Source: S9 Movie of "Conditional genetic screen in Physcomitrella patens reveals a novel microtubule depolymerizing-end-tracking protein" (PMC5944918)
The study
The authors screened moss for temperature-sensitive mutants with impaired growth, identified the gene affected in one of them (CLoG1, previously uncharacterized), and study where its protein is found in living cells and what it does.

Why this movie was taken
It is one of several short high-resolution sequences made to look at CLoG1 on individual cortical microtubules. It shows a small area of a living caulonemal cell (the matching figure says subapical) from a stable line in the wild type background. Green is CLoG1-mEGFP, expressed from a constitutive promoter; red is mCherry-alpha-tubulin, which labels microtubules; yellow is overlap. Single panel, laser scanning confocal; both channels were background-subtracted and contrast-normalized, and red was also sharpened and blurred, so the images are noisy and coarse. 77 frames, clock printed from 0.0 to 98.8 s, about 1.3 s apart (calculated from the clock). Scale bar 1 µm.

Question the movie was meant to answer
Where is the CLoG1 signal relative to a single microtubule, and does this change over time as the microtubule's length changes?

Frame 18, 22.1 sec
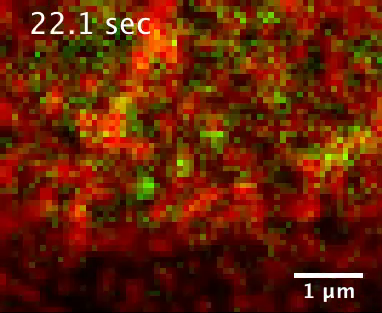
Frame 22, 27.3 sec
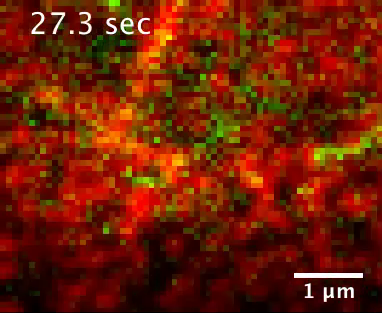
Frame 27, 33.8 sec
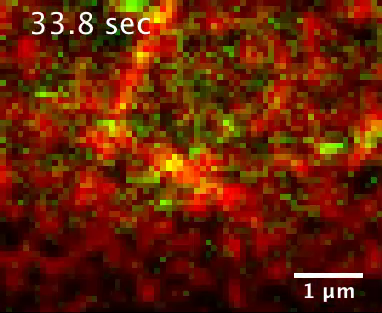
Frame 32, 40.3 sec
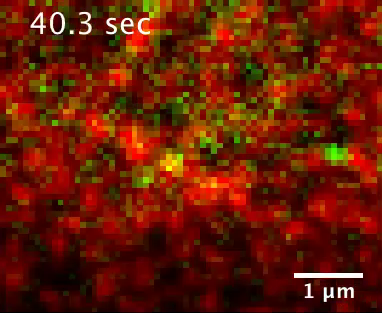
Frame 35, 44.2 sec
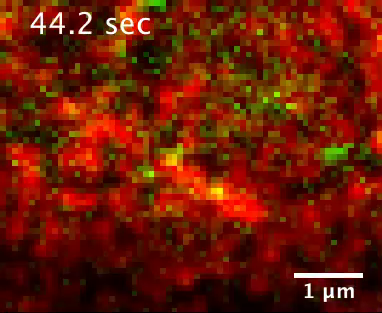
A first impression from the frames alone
The same end lacks CLoG1 while growing and paused but carries a CLoG1 focus while shrinking. Seen: from about 22 to 70 s the mCherry-tubulin limit advances roughly 3 µm and then pauses, with CLoG1 staying behind it on the lattice. From 74.1 s CLoG1 lies at the retreating limit, and from 76.7 to 92.3 s one compact focus moves back with it. The filament acts as its own control for expression level and focus. Known: few plant proteins are reported at shrinking ends; Arabidopsis NEK6 is one precedent (PMC5552743). Inference: CLoG1 may recognise a feature of the depolymerizing end, such as curled protofilaments or GDP-tubulin. It could also be lattice CLoG1 swept up by the end, because the end retraces a stretch that was already decorated.

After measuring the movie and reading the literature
CLoG1 marks a microtubule end only while shrinking
In living moss cells, two of two microtubules followed from growth to shrinkage carried little CLoG1 at the end while growing but a compact CLoG1 spot riding back on the end while shrinking, which is what the source paper itself reports and plots from these same movies.

A microtubule end alternates between growth, pause and shrinkage, and proteins at the end usually prefer one state. The first reader noted that one end lacks CLoG1 while growing and paused but carries a CLoG1 focus while shrinking. What cannot be tested here comes first: how CLoG1 gets onto the shrinking end. That needs many catastrophes, ends shrinking through undecorated lattice, or purified protein.

The observation itself holds. In S9 the tubulin limit grows about 2.7 µm at roughly 4 µm/min, pauses near 65-69 s, then retreats. Green at the tip is near background in growth and pause (4.6 and 5.7 units), while one spot averaging about 100 units travels back 2.5 µm at 7.6 µm/min. It is one continuous diagonal, not fixed patches lighting in turn. My first comparison over the same stretch of cell exaggerated the difference. With an equal search in both phases it is 31.5 against 76.3, p = 0.006, smaller but still present.

S8, the only other opened movie with a growth phase, agrees: 16 growing, 51 shrinking. That makes 2 of 2 microtubules. The S8 pause is less clean (22 with the same search), so "absent while paused" rests on S9 alone. S6 and S5 show CLoG1 on shrinking ends without a measured growth phase.

This is the paper's own result. Its title names a depolymerizing-end tracker, its text says CLoG1 was never seen accumulating on growing microtubules but was seen after catastrophe, and Fig 8B prints this microtubule and its kymograph. Fig 7 adds 46 depolymerizing ends; Fig 6 and S7 Fig show larger-scale localisation only. Arabidopsis NEK6 behaves similarly.

What may be left is how the focus starts. In S9 the end seems to withdraw about 1 µm without a clear focus, over 3-4 frames, until it meets a CLoG1 patch on the lattice that had crept outward at about 2 µm/min. This favours, slightly, the reader's second idea that lattice CLoG1 is collected. Against it: one frame of that stretch slightly exceeds earlier background, S8 has some tip signal before it retreats, and the S9 spot later dims, so protein is not simply swept up and kept. Slow binding from a CLoG1-poor cell edge, or a second filament in a thin bundle, is not excluded. The mechanism is therefore open, and the finding as a whole is known.

Side observation: the "seconds" in Fig 8B's right column match movie frame numbers, not the printed clock.

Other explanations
1. Direct binding from cytosol to a shrinking-end structure (curled protofilaments or GDP-tubulin): about 40%. For: compact spot, slow and fast ends labelled (Figs 7, 8); S8 tip signal already slightly raised at the turn. Against: no clear focus in the first ~4 s of retreat in S9, but slow loading and low cytosolic CLoG1 at the cell edge would explain that.
2. Chain of fixed lattice patches lighting in turn: under 3%. Against: continuous constant-speed diagonal (r2 0.99).
3. Lower green background at the cell edge hiding CLoG1 on the growing tip: about 5% as a full explanation. Against: position-matched contrast survives a fair search (31.5 v 76.3). It could contribute to the bare first micrometre, beyond 4 µm.
4. A bundle, the shrinking end belonging to a second filament: about 10% in S9; not excludable at this resolution. S8 looks like a cleaner single filament and gives the same pattern.
5. A vesicle or particle crossing by chance: under 3%; repeats in S8, S6 and S5.
Rivals 1 and the favoured account compete over loading; 2-5 are about whether the observation is real.

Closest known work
PMC5944918 (source, opened): same microtubule, same claim, kymograph printed. Left as new: only the possible late start of labelling at a lattice patch.
PMC5552743 (opened): nearest outside paper. Arabidopsis NEK6-GFP is preferentially on shrinking ends, fast and slow, most growing ends unlabelled, and particles transfer between microtubules. Same kind of behaviour; different protein and species, quantified over many ends.
PMC5940359 (not opened; abstract in search): multivalent NDC80 particles track shortening microtubules in vitro whereas single complexes do not. Relevant to mechanism only.

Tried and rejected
- First position-matched test (p = 0.00015) was biased by local-maximum placement; replaced by the equal-search test (p = 0.006).
- Free single-frame step fits for the red end lock onto noise (frames 34-35, 71-76). A continuity-constrained track got stuck in S8 after frame 42 and in S9 from about frame 66, so the green spot was tracked separately; exact red-green lag late in retreat is not measured.
- S8 as a second case of bare retreat: weakened by tip signal of 15.1 ± 4.5 around the turn.
- S6 right-hand end as a test of bare retreat: limit too diffuse.
- Slowing of shrinkage after pick-up: too few frames, not claimed.

